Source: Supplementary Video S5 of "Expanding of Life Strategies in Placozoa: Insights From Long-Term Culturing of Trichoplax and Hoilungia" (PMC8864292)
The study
The authors keep four placozoans (Trichoplax and Hoilungia; haplotypes H1, H2, H4, H13) in culture for years and describe their body forms, feeding, behavior, vegetative reproduction and regeneration under different food conditions.

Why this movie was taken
It films a "swarmer", the term for a small juvenile placozoan produced by vegetative reproduction, from untreated Hoilungia sp. (H4 haplotype). H4 was cultured with the green alga Tetraselmis marina and two cyanobacteria, Spirulina versicolor and Leptolyngbya ectocarpi. Single panel, apparently color transmitted light; no fluorescent marker is mentioned. Nothing in the frames is labelled, so neither the swarmer nor the filaments and green cells around it are marked. Many frames are repeats. Frame interval, playback speed and scale are not given.

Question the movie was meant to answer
What does a swarmer of this haplotype look like, and what, if anything, does it do among the surrounding material over time?

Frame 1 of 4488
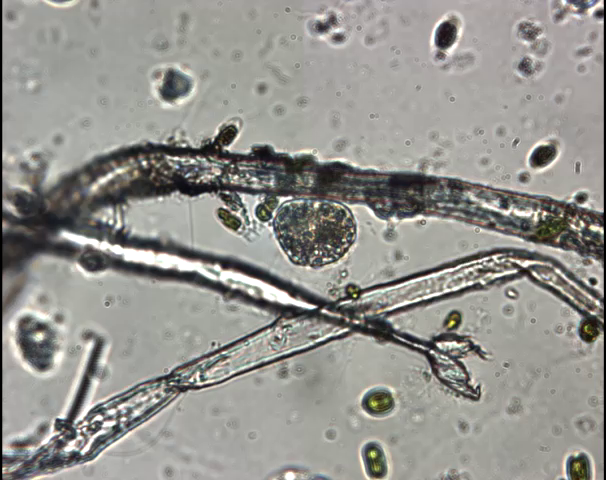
The likely swarmer is the compact, granular body lodged beneath the upper filament, a small juvenile that has yet to flatten into the adult placozoan form. An adult placozoan is a thin disc of two ciliated epithelia with fiber cells between them. It has no muscles or synaptic nervous system, glides on the cilia of its lower epithelium, and digests algae externally with secretions from that same layer. Swarmers bud off vegetatively and disperse, and in other placozoan work they later settle and flatten.

This one is rounded but slightly tapered away from the filament, with a smooth, continuous margin and tightly packed granules and refractile inclusions, probably vesicles or lipid stores. It is only about two to three algal cells across, so it must contain few or very small cells. Cilia, tissue layers and an internal cavity are not resolved.

The green, walled cells are probably Tetraselmis, several without visible flagella; two touch or nearly touch the swarmer, but nothing shows they are being digested. The broad, partly empty filaments look too thick for Leptolyngbya or Spirulina and may be old algal walls or other fibers. The movie can now test whether the swarmer rotates by ciliary beating, changes shape, or stays held against the filament.

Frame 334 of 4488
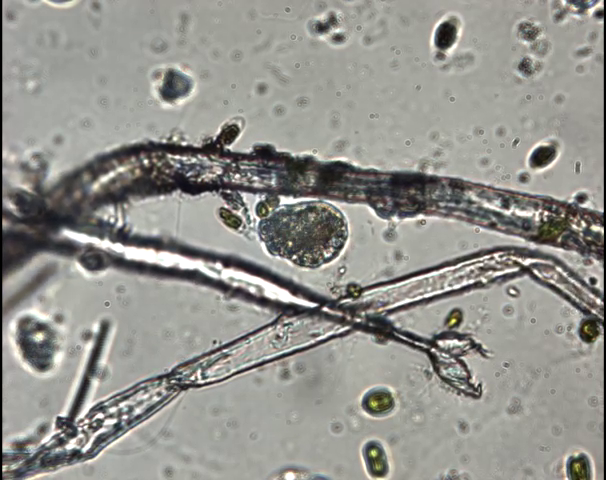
The swarmer is alive and actively deforming, not just resting under the filament. The filaments and neighbouring algae hold their places, apart from a slight jerk of the filaments near frame 329, while it broadens along the filament, then pushes a soft-edged lobe across it around frame 167, and draws back into a compact ovoid by frames 223 to 334. A green body on the filament, probably an algal cell, shifts outward with the lobe and returns as it withdraws, so the two are probably in contact or stuck together.

The swarmer ends nearer the alga beside it, narrowed toward that cell, with a more scalloped margin and redistributed granules. Contraction is a likely cause: in Trichoplax, epithelial cells contract by actomyosin, and fiber cells may also contribute. Ciliary beating could add rolling, since cilia are unresolved and a turn in depth would also change the outline. The alga shows no sign of lysis, so this is contact or probing rather than demonstrated feeding.

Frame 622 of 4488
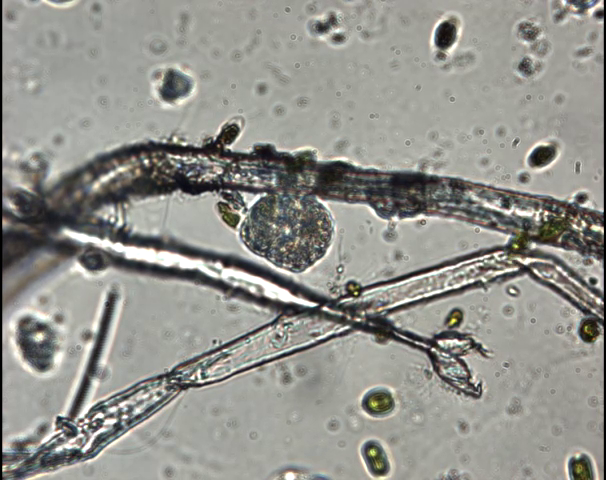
The swarmer goes through a second contraction and relaxation, this time spreading over the alga beside it. It first tightens, with a notch facing that cell around frame 430, then rounds out and broadens by frames 478 to 526, and finally shifts toward the neighbouring algal pair and up against the filament. Its outline enlarges too quickly for growth. Relaxation and flattening are more likely, which would also explain why separate bright inclusions now show through its middle, though a turn in depth could contribute.

The small alga is first overlapped and then hidden, but the frames cannot separate covering from engulfment, and no lysis is visible. Adult placozoans cover algae and digest them externally, so this could be an early feeding posture, but that is a guess. The green body on the filament moves outward again as the swarmer expands, strengthening the case for mechanical coupling. The swarmer has still not left the filament.

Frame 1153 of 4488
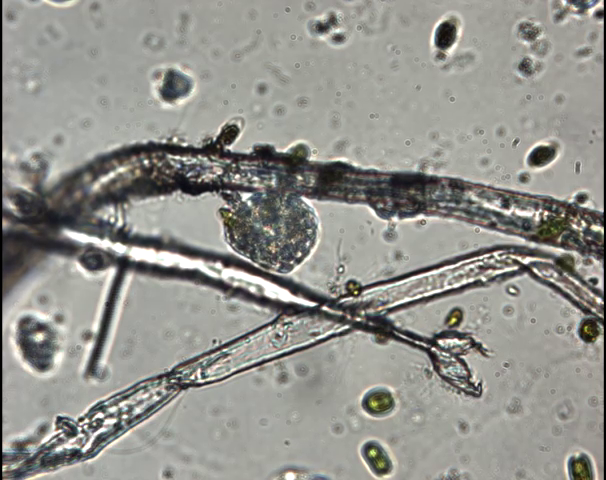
The swarmer repeats its cycle of contraction and spreading, and this time uncovers the alga it had hidden. Its algal side indents by frame 799, and the alga emerges at that edge by frame 887. By frame 1065 the swarmer is a compact bean shape, clear of the upper filament and with its far margin against the lower one, its first brief contact there; the alga is fully exposed, still green and apparently whole. By frame 1153 it has broadened again, returned to the upper filament and moved over the algal pair. The earlier cell was therefore most likely covered, not engulfed, and shows no visible digestion.

Coordinated cell contraction followed by relaxation probably drives the shape change, with cilia perhaps helping it shift and turn. Repeated covering fits probing or brief external feeding, but neither is shown.

The green body on the filament stays outward through the frame 1065 contraction, which weakens my earlier idea that it is coupled to the swarmer. Nearby, a slender rod, probably a cyanobacterial trichome, glides lengthwise to the lower filament, independently of the swarmer.

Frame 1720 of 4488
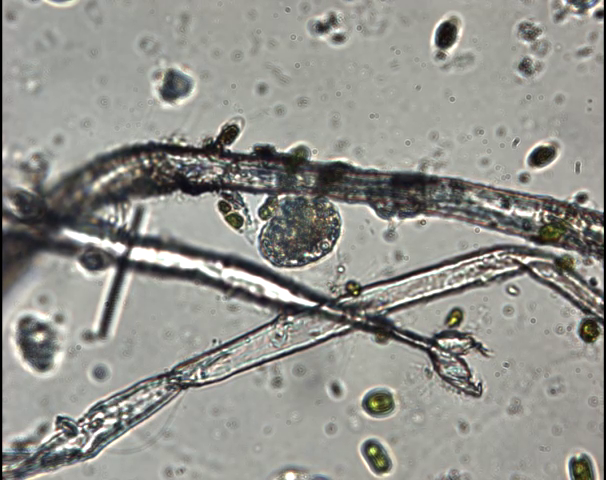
The swarmer disengages from the algal pair and shifts a short way along the filament without letting go of it. It stays broad at first, with one algal cell caught against its edge through frame 1342, then backs away between frames 1437 and 1531. Both cells of the pair emerge still green and whole, so this second covering also ends without visible digestion.

By frame 1625 the swarmer's near margin indents, and by frame 1720 it forms a deep notch around another green cell, probably the small alga it covered earlier. Local contraction could fold the margin this way, though a turn in depth could too. Its outline has shrunk slightly, and round vesicle-like inclusions are now clearer along the opposite edge. A faint strand lies between swarmer and pair; it could be mucus or shed algal wall.

The rod keeps gliding lengthwise, now across the lower filament, and its cross-striping supports a cyanobacterial trichome.

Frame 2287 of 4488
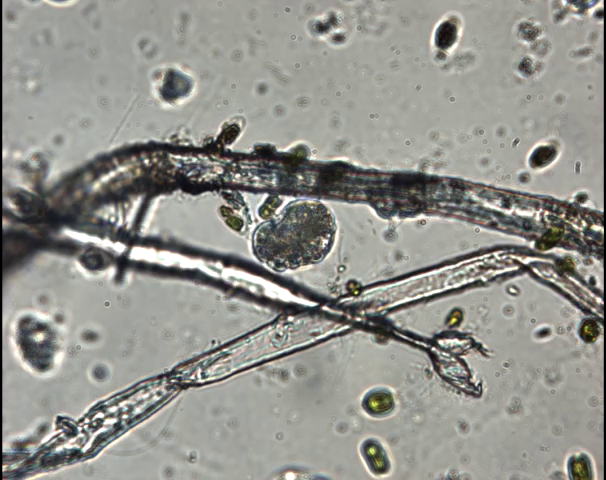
The swarmer completes another cycle of relaxation and contraction, and ends by pulling away from both the alga and the filament. The notch opens by frame 1909 as the body rounds up; it then broadens against the filament and partly overlaps the alga at frames 2003 to 2098. By frame 2193 it tightens into an oval, and by frame 2287 it is bean-shaped and about a quarter smaller in outline than at its broadest, with its concave side facing the exposed alga and a narrow gap along most of the filament.

The notch forms twice on the side facing this alga, so the alga may be shaping or triggering the fold, though rolling could give a similar outline. The alga now looks two-lobed, perhaps two cells, and remains green and intact, so feeding is still not shown. Contraction probably also crowds the round inclusions along the opposite margin, where they stand out most.

The striped rod keeps gliding in the same direction at a steady pace. Its leading end has passed under the upper filament and its trailing end is now close to the lower one, as expected of a cyanobacterial trichome gliding along its own axis.

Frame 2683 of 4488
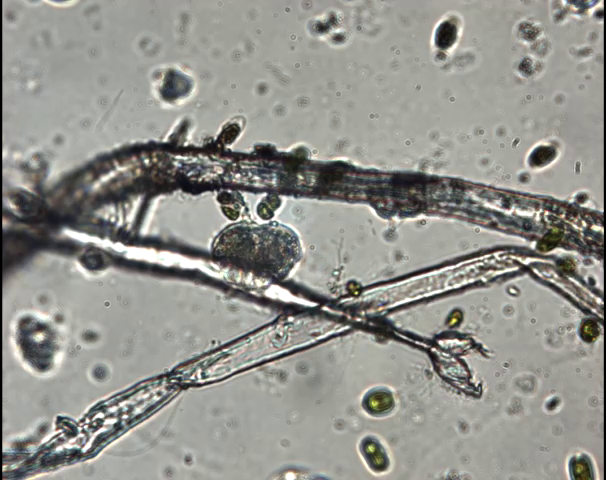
The swarmer leaves the upper filament and swings across the gap onto the lower one, its clearest change of place so far. It holds its bean shape and only edges away through frame 2485, reaches the lower filament around frames 2551 to 2617, then shifts along it and overlaps it by frame 2683. Cilia probably drive this travel, because contraction alone would reshape the body without carrying it; no beating is resolved.

The long axis turns as it moves, yet the shallow notch keeps facing the two-lobed alga even after a gap opens. This suggests the alga is not simply moulding the notch, and a persistent local contraction or fold is more likely. The neighbouring algal pair shifts and reorients as the swarmer passes, so the faint strand may tether them, though ciliary flow could also move the cells. One of the pair looks darker once it has turned, before any new covering, so this is probably its orientation rather than digestion. All remain intact, so feeding is still not shown.

The trichome continues its glide in the same direction, and its leading end emerges beyond the upper filament.

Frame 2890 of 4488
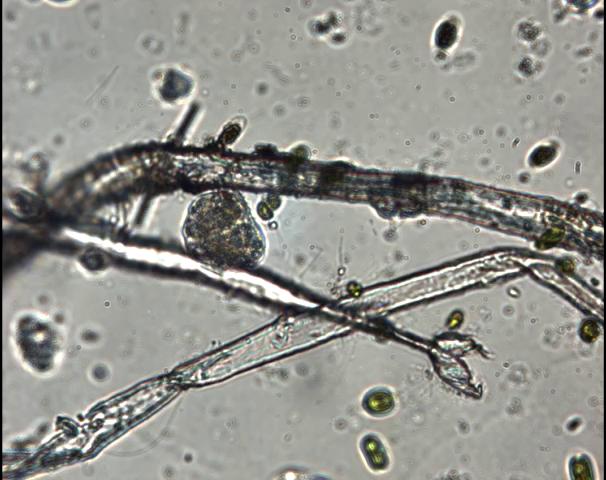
The swarmer relaxes on the lower filament, then quickly reaches back to the upper one, ending with its body bridging the gap. Its notch flattens out by about frame 2729, leaving a smooth oval, so the notch was a reversible contraction or fold rather than the persistent one I suggested. Between frames 2821 and 2890 a broad lobe rises past the algal pair, and the body narrows toward the upper filament. Local contraction with relaxation elsewhere could push out such a lobe, while cilia probably help carry and turn the body. Inclusions now show across most of its area, consistent with thinning, though a turn in depth could also reveal them.

The algal pair reorients before the lobe arrives, then disappears behind or beneath it. This is renewed covering; engulfment or digestion is not shown. The two-lobed alga stays outside, green and intact.

The trichome continues gliding outward past the upper filament, its trailing end clearing the lower one.

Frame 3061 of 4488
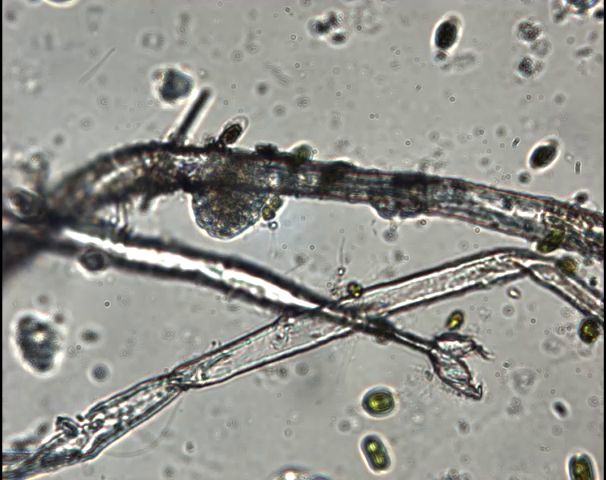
The swarmer finishes its crossing by passing its leading end across the upper filament and then withdrawing its rear from the lower one. The front advances first: the narrow lobe widens against the filament by frame 2947 and overlaps it by frame 2975, while the opposite end stays close to the lower filament until about frame 3004. The rear then pulls away, leaving a clear gap by frame 3061. Ciliary traction at the front, followed by contraction of the stretched body, would explain this order, but cilia remain unresolved and the body may pass over or under the filament.

As it rounds up, its margin becomes more scalloped and presses against the two-lobed alga, nudging it and partly overlapping it. That alga stays green. The covered algal pair does not reappear in the vacated space, so it may be hidden or carried along; uptake is not shown.

The trichome keeps gliding outward, its trailing end now almost at the upper filament.

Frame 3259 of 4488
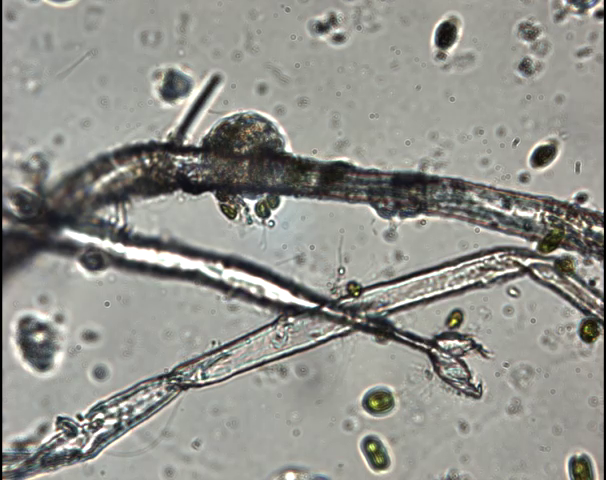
The swarmer crosses to the outer side of the upper filament, its front advancing while its rear withdraws. A thin rim emerges by frame 3094 and swells into a dome, the body straddles the filament about evenly near frame 3160, and by frame 3259 its former side is almost clear. The filament barely moves and its edges stay visible across the body, so the swarmer probably passes beneath or partly around it. Ciliary gliding probably carries it, while shape change lets it fit past; its margin goes from scalloped to smooth, consistent with relaxation.

Its retreat uncovers the two-lobed alga and then both members of the hidden pair, the second as a darker cell at the filament's edge by about frame 3241. All look whole, which again favours covering over uptake. Small clear bodies and strands between them could be mucus or shed walls. A walled alga attached to the outer side becomes a dark patch within the dome, so it is probably now covered.

The green body that had sat on the filament's outer edge starts to move when the swarmer's flank reaches it. It sinks from that edge after about frame 3153 and lies across the filament by frame 3259, so the passing body probably pushes or drags it.

The trichome slides farther outward.

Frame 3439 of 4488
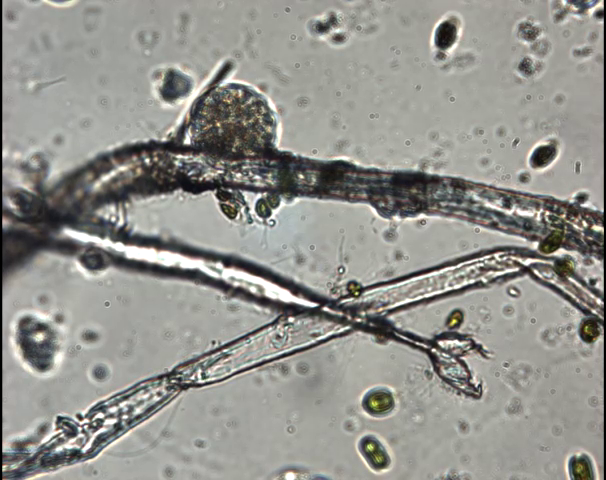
The swarmer completes its passage to the outer side of the filament, then turns along it toward the gliding trichome. Its dome grows steadily as its rear withdraws: through about frame 3379 it moves mostly outward, and by frame 3439 nearly the whole body is exposed as a rounded disc with its base still against the filament. The growing outline reflects emergence, not growth. Its margin stays rounded without the earlier notch or lobe, so ciliary gliding probably does most of this work; cilia remain unresolved.

From frame 3409 its flank meets the trichome and overlaps or presses against it. The trichome still edges outward and tilts slightly, so the swarmer may be pushing it, but contact alone does not show feeding.

The algal pair and the two-lobed alga left behind remain green and whole, again without visible lysis. The green body displaced from the outer edge keeps crossing the filament the opposite way to the swarmer, and its rim emerges on the inner side beside the two-lobed alga by frames 3401 to 3433. The swarmer's ciliated surface may have swept or rolled it around the filament, though that is a guess; it was moved, not taken up.

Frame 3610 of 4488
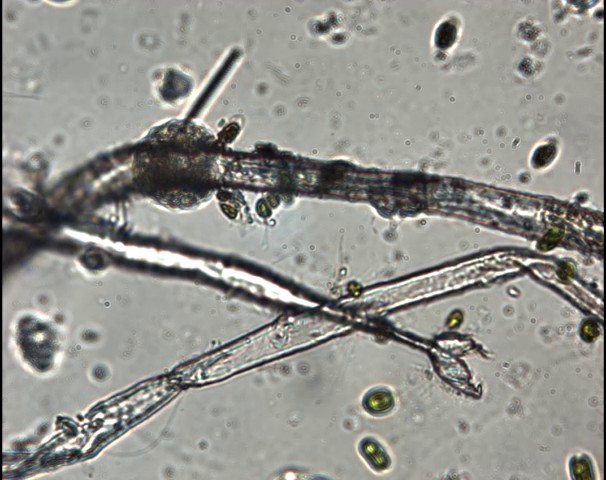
The swarmer reverses its crossing, gliding back along the filament onto the trichome's trailing end and then sinking back across to the inner side. It hardly moves at first, shifts along the filament through frame 3525, and pauses. Most of the return comes between frames 3553 and 3610, when it ends up straddling the filament with a lobe on each side. This looks like local exploration rather than directed dispersal. Cilia probably carry it, while contraction may produce the newly scalloped margin.

A dark patch near its rear edge by frame 3525 becomes an exposed, walled alga by frame 3610. The patch stays nearly in place as the swarmer retreats, so this is uncovering, not ejection. It has the position, stalked attachment and shape of the outer-side alga covered on the outward trip, and it looks whole despite prolonged covering. External digestion is still not shown.

The trichome extends slightly farther outward without bending, so the overlap has neither trapped nor visibly damaged it.

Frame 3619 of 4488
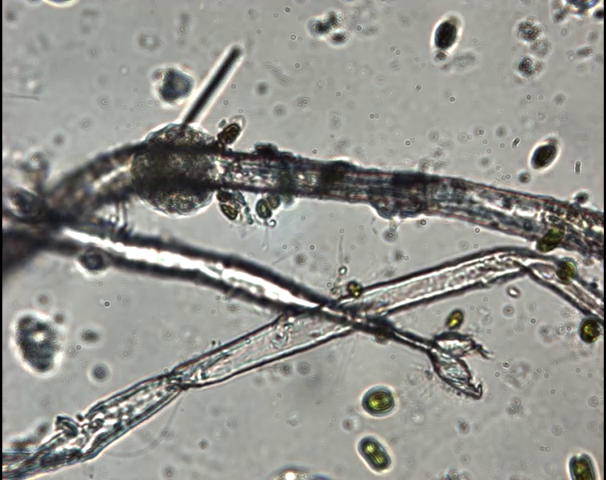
The swarmer is still sinking back to the inner side of the filament, in a small step that continues the return rather than starting anything new. Its outer dome lowers slightly while the inner lobe bulges farther into the gap, and much of this shift is already complete by frame 3613. Because both margins move the same way by similar amounts, the whole body is probably being carried across, most likely by ciliary gliding; contraction alone would tend to draw the margins together. The inner margin also looks a little smoother and rounder, so slight relaxation may contribute. Cilia remain unresolved.

The trichome holds its position as the dome slides down its overlapped end, which suggests that the swarmer is not gripping it firmly. The newly exposed alga on the outer side and the cells on the inner side also stay in place and look whole, so there is still no sign of uptake or digestion.

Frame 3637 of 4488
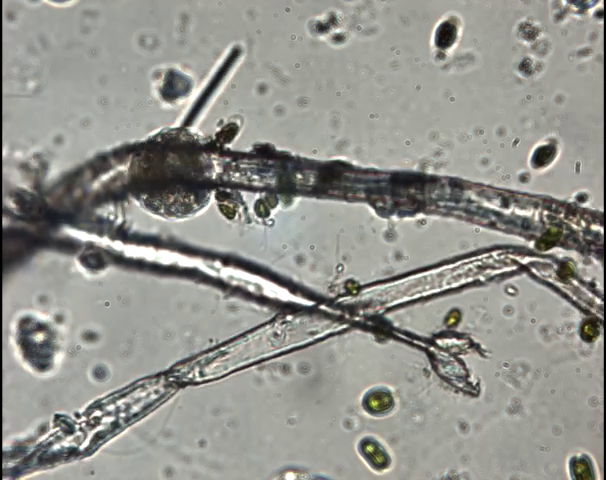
The swarmer keeps slipping back to the inner side of the filament, now also edging along it away from the two-lobed alga. Its outer dome sinks and its inner lobe advances by about the same small amount, so this still fits whole-body gliding on unresolved cilia better than contraction. The inner lobe stays smoothly rounded, with no new notch or indentation. The gap between its flank and the alga beside it widens slightly, and the alga remains green and whole, so that contact has left no visible sign of feeding.

The filaments and the cells attached to them shift slightly together around frame 3633 while most loose particles stay put, so the stage probably did not move. The shift is abrupt, which fits the swarmer tugging on the filaments or releasing them better than slow settling, though a brief current could do the same. The swarmer's own displacement is larger, so it is not simply riding along. A little more of the trichome's overlapped end is exposed as the dome recedes.

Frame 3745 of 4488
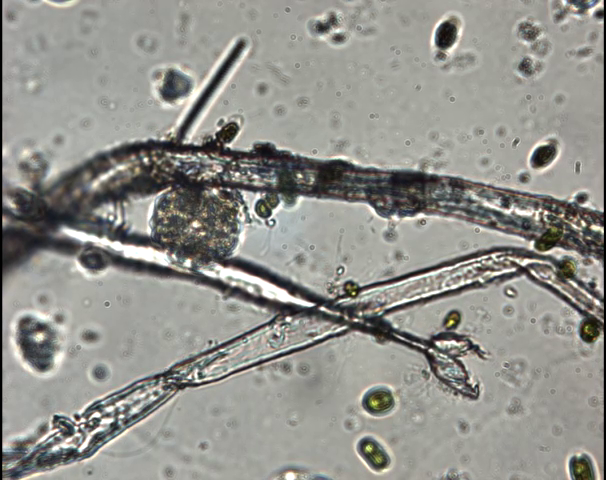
The swarmer glides fully back to the inner side of the upper filament and crosses the gap again, returning to the lower filament it had left earlier. Its outer dome is gone by frame 3655, and the rounded body then advances steadily until its front meets the lower filament around frame 3709. It slows there, then overlaps the filament by frame 3745 while its rear still touches the upper one. It travels nearly as a rounded whole, so unresolved cilia probably carry it. The margin becomes more scalloped on arrival, which could reflect local contraction or individual surface cells bulging.

The swarmer also shifts toward the algae, reversing the brief drift away that I noted last. It progressively covers the nearer green cell, which is hidden by frame 3745, while the two-lobed cell beyond stays exposed and green. This is renewed covering; uptake or digestion is not shown. Inclusions look clearer mainly because the upper filament no longer overlies them. The trichome's freed end is straight and unbroken, so the contact left no visible damage.

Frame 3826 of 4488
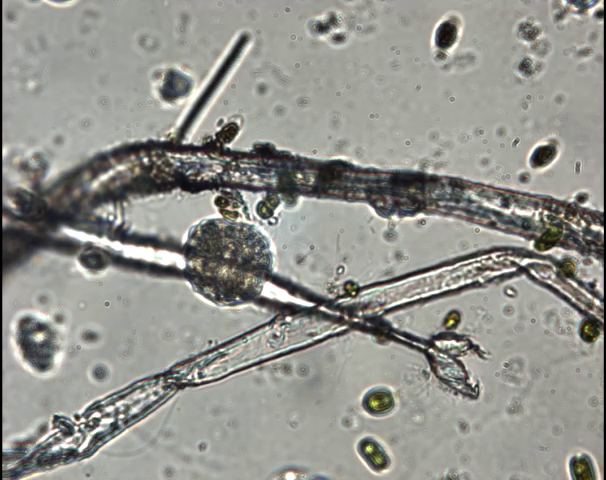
The swarmer lets go of the upper filament and glides across the lower one until it straddles it, while also sliding along it. Its rear clears the upper filament by about frame 3785, and the body then advances steadily, staying nearly circular and about the same size. Without a stretched lobe or dragging rear, this is better explained by ciliary gliding than by contraction, although cilia remain unresolved. The finely scalloped margin persists throughout the crossing, so it is probably individual surface cells bulging rather than a brief response to arriving at the filament.

As the rear withdraws, the covered algal pair reappears, and by frame 3826 both cells are exposed side by side. They keep their pigment and stay beside the stranded debris instead of following the swarmer, so this covering too ends without demonstrated uptake or lysis. The two-lobed alga is unchanged, and the trichome edges only slightly farther outward as it slows.

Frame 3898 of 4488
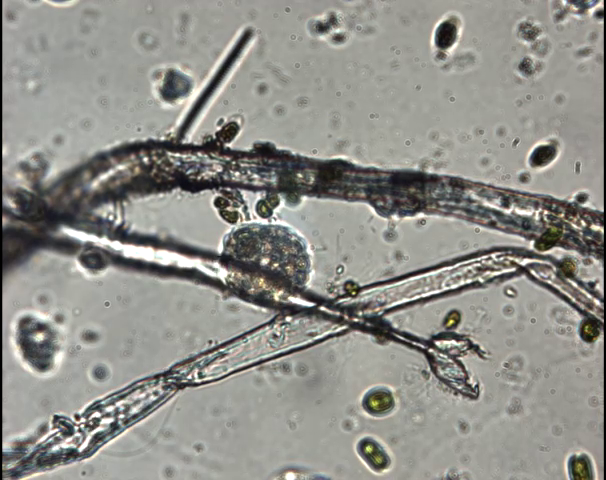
The swarmer creeps along the lower filament past the freed algae, and because its path runs oblique to the filament, it slips most of the way back to the gap side. The lobe that bulged beyond the filament shrinks to a narrow rim, while the body keeps a similar width, so steady ciliary gliding still explains this better than contraction. Cilia remain unresolved. The filament's dark edges now cut more sharply across the body, suggesting that the swarmer lies at least partly beneath it.

Bright, separate inclusions become clearer in the body, with rounded cell-sized bulges along its flank. Slight flattening could spread the contents this way, or a focus change could sharpen them. The scalloping softens a little on the gap side.

Its margin now sits just beneath the two-lobed alga, reaching a small clear body at that cell's base. The algae stay in place with their pigment, so this remains close contact without demonstrated feeding. The trichome has stopped advancing.

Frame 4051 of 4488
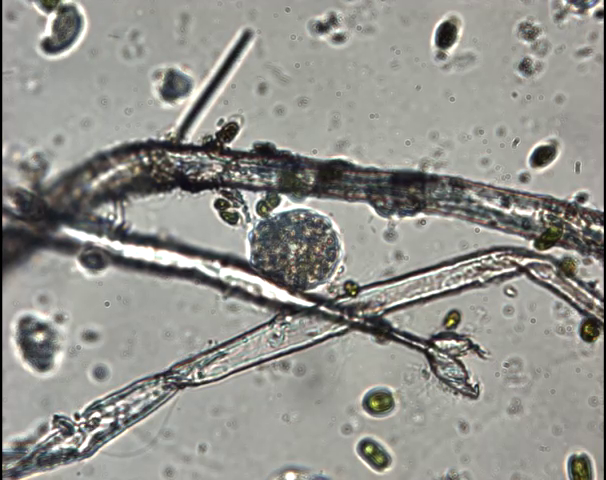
The swarmer backs out from the lower filament and returns wholly to the gap. It keeps edging along the filament and then turns toward the upper one, leaving only a thin gap. The overlap shrinks steadily through frame 3975 and is nearly gone by frame 4025. The body stays round and about the same size, and its granules largely keep their places within the outline as it travels about half a body width. Rolling would have carried them round, so gliding on unresolved cilia is the better explanation. Inclusions look clearer mainly because the filament no longer overlies them.

The swarmer's shoulder now rests against or very near the two-lobed alga, which tilts slightly as the swarmer passes and was probably nudged. That cell and the neighbouring pair remain green and exposed, so this is another contact without visible feeding. The trichome has essentially stopped gliding.

From frame 3949, a pale, flexible cell, probably a ciliate, repeatedly changes position and bends into a curve far from the swarmer, with no contact between them.

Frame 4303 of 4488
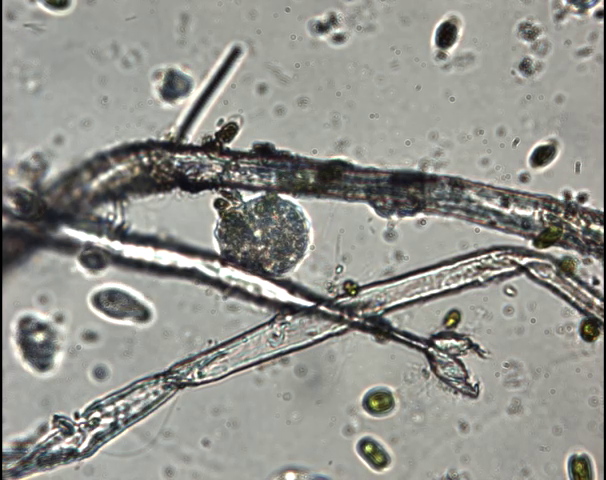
The swarmer is covering algae again, this time both groups in the gap. It first glides off the lower filament and under the edge of the upper one by about frame 4177, covering the two-lobed alga, and pivots in its own plane by about 40 degrees by frame 4145. It then turns along that filament toward the algal pair, moving fastest and pivoting the opposite way between about frames 4257 and 4303. The body stays nearly circular and its granules turn with it, which fits unresolved cilia: in Trichoplax, reversals of rotation come with reversed ciliary strokes (PMC4558020). Only on reaching the pair does its margin indent, perhaps by local yielding or contraction.

A green patch shows through the swarmer at the two-lobed alga's old position, even as the body slides past it. That cell has therefore probably been covered in place rather than carried or engulfed, and its pigment persists. One member of the pair is also overlapped while the other stays exposed. The loose green body on the filament's inner edge shifts back beneath the filament as the swarmer pushes in, so it is again displaced by contact. No lysis is visible.

The trichome slowly reverses, sliding back toward the filament. The probable ciliate, now oval, roams past it without reaching the swarmer.

